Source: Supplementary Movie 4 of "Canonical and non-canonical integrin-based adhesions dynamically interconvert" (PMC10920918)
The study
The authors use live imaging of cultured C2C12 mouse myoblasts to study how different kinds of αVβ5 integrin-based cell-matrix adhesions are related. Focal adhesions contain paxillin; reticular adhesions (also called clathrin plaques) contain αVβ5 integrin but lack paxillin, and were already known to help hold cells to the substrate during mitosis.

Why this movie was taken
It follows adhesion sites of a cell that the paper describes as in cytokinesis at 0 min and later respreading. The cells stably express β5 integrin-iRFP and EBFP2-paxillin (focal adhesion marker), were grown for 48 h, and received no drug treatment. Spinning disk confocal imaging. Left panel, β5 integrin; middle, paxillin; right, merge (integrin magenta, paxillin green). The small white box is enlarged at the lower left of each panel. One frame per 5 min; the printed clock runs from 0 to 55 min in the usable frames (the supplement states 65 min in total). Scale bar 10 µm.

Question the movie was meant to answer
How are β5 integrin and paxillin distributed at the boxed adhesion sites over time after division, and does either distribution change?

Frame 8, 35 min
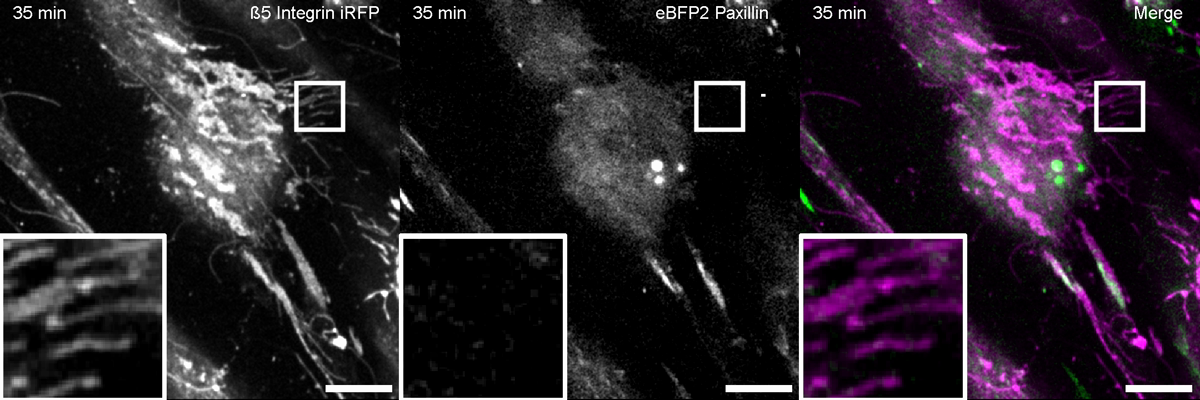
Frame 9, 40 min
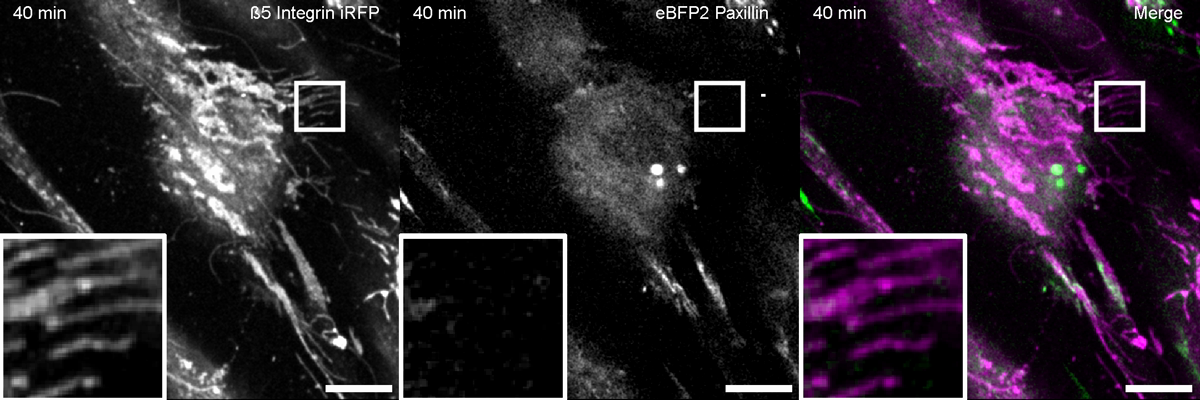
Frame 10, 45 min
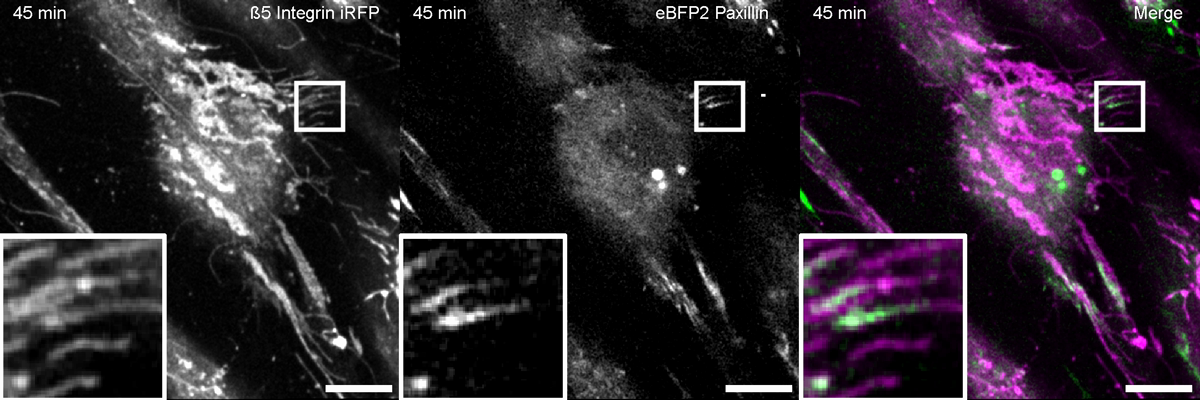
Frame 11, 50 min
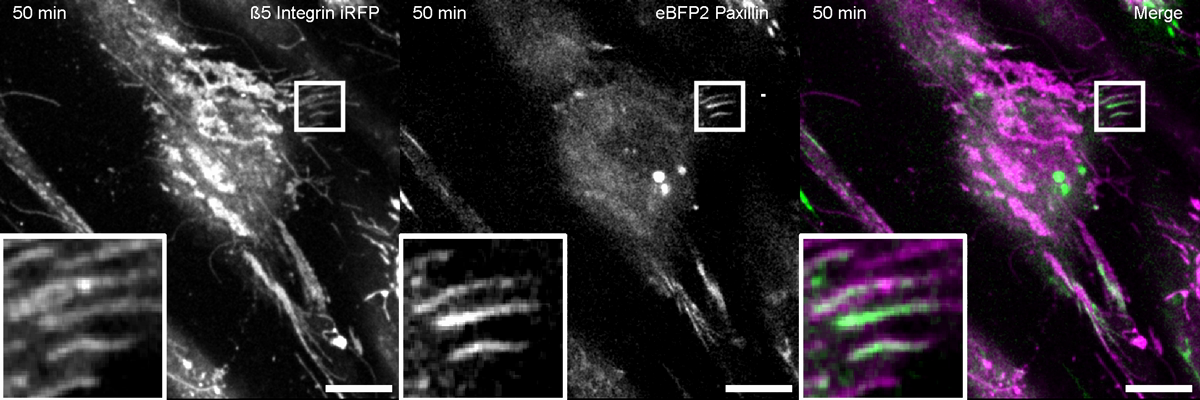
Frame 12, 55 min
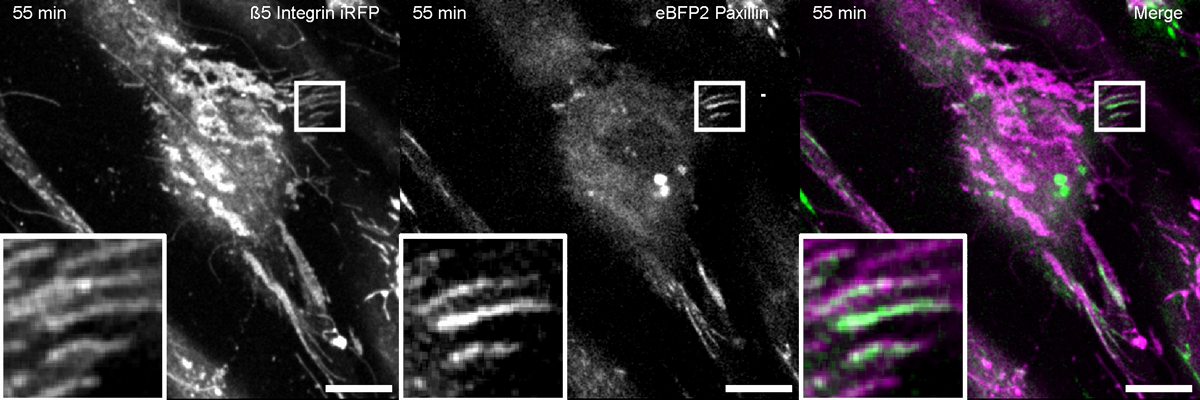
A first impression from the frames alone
Paxillin assembly extends outward along β5 strands already in place, leaving two-part strands. Seen: paxillin first appears at the body-side root of the strands (40 min). It then forms tapering streaks (45 min), and the middle one reaches farther out at 50 and 55 min (about 1.6, 2.6 and 3 µm in the notes). The outer strand ends still carry β5 with little paxillin, so one continuous integrin strand has a focal-adhesion-like inner part and a paxillin-poor outer part. Established: focal adhesions under tension often grow toward the cell centre by adding new material. Inference: here a composition boundary seems to travel outward through integrin already bound to the matrix, with extension slowing after 50 min. Its pace may follow the advancing edge or adaptor loading along the strand. Conversion itself is what the movie was made to show; the direction and the mixed strands are the less obvious part.

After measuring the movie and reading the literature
Paxillin fills old integrin tracks behind cell edge
In one cell respreading after division, paxillin moved outward along 2 of 3 integrin tracks already on the substrate (the third lit up at once), and a second movie with an actin marker suggests the advancing cell edge sets where this can happen, with paxillin often following a few minutes later.

When a muscle precursor cell rounds up to divide, strands of β5 integrin stay on the substrate without the focal adhesion protein paxillin. Movie 4 shows paxillin returning as the cell respreads. The first reader proposed that it travels outward along each strand, leaving two-part strands.

What is seen is narrower: 2 of 3 measurable strands in one cell. The middle front reaches 3.3, 3.8 and 4.3 µm at 45, 50 and 55 min, and the upper 1.0 to 5.1 µm from 40 min. The tip's share of the maximum rises on the middle strand, so this is not simple brightening. The lower strand goes from nothing to nearly full length in one interval, and there is no slowing after 50 min.

What sets the boundary could not be tested directly in Movie 4, which has no membrane or actin marker. A faint β5 haze, inferred to be the advancing cell, spreads between the strands and arrives late at the lower strand, as paxillin does; but paxillin is ahead of it by up to 0.46 µm in places. Movie 3, one migrating cell with an actin marker, is the better test. None of 14 β5 pieces never covered by actin gained paxillin, against 6 of 8 that became mostly covered. Most of the six belong to one box, and two covered pieces stayed empty, so coverage looks necessary but not sufficient. Of 1,769 strand pixels that loaded, 863 did so in the same frame as actin and 906 one to three frames later; none came first at the main thresholds, though stricter actin cuts give some exceptions.

The simplest account, about 70% likely, is that the cell edge decides where paxillin can load, and loading follows with a short delay. The mixed strands would then mostly be passing states. A boundary set by adaptor loading or tension is the main rival; frames 5 min apart cannot separate it from a uniform delay. Coat retreat is untested.

The paper already says scaffolds are decorated once daughter cells reach them. Its Fig. 6 measures across strands or whole masks. Supplementary Fig. 11d shows a fibre with paxillin only on its inner part, Fig. 1f shows mixed scaffolds, and Fig. 5f kymographs the reverse, distal-first loss. Respreading along retraction fibres is known. What is left is a small unplotted detail: the root-to-tip order and its lag. Kymographs at seconds resolution with a membrane marker would settle it.

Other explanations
(a) Adaptor loading or tension sets a boundary moving through integrin already covered, about 0.2. For: 906 of 1,769 loaded Movie 3 pixels lag actin by at least one frame; the upper strand tip was under actin at 20 min but filled by 30-35 min. Against: 86% of boxed strand pixels are positive in the frame when coverage becomes complete, and 5 min sampling cannot tell a travelling boundary from a uniform delay or dim onset. Coat retreat is untested (no clathrin or stonin1 in these movies).
(b) Whole strands convert at once and the front is a threshold effect, about 0.07 for middle and upper. Against: tip/root ratios change. It fits the lower strand at this sampling.
(c) Outer ends look empty through focus or low signal, about 0.03 as main cause. Against: β5 ends stay visible, no drift. Weak EBFP2 may still hide some paxillin.
(d) Bleed-through raising β5: unlikely between EBFP2 and iRFP (established knowledge); haze without paxillin also argues against it.

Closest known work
Nearest: PMC10920918 (source; searched passages and Figs 1, 3, 5, 6, S11 opened): same conversion, mixed scaffolds visible, reverse distal-first loss kymographed. Left as new: only the root-to-tip order in assembly (2 of 3 strands here, 2 of 2 traced in Movie 3) and its timing relative to coverage.
PMC7614879 (passages opened): daughter cells respread along retraction fibres to reoccupy the mother footprint; no β5/paxillin order in the passages read.
PMC10225744 (passages opened): reticular adhesions lack paxillin and form at flat clathrin lattices; no conversion by respreading in the passages read.
PMC9234671 (not opened, abstract opening only): αVβ5 in focal adhesions or flat clathrin lattices.
PMC10104879 (not opened, abstract opening only): mitotic cells cannot couple newly bound integrins to actomyosin.

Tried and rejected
Drift, saturation and threshold-only advance rejected as the main cause on the middle and upper strands. First scale match (0.22) replaced by 0.275. 'Slowing after 50 min' rejected. Diffuse paxillin as an edge marker was too weak at 45 min. Top-right strand gave no paxillin above noise; bottom and top-left strands are short or cut by the inset edge, so they are not in the 2 of 3. My earlier wording that paxillin is never ahead of actin was narrowed after the threshold test. Coat retreat, seconds-scale timing and cause could not be tested with these movies.

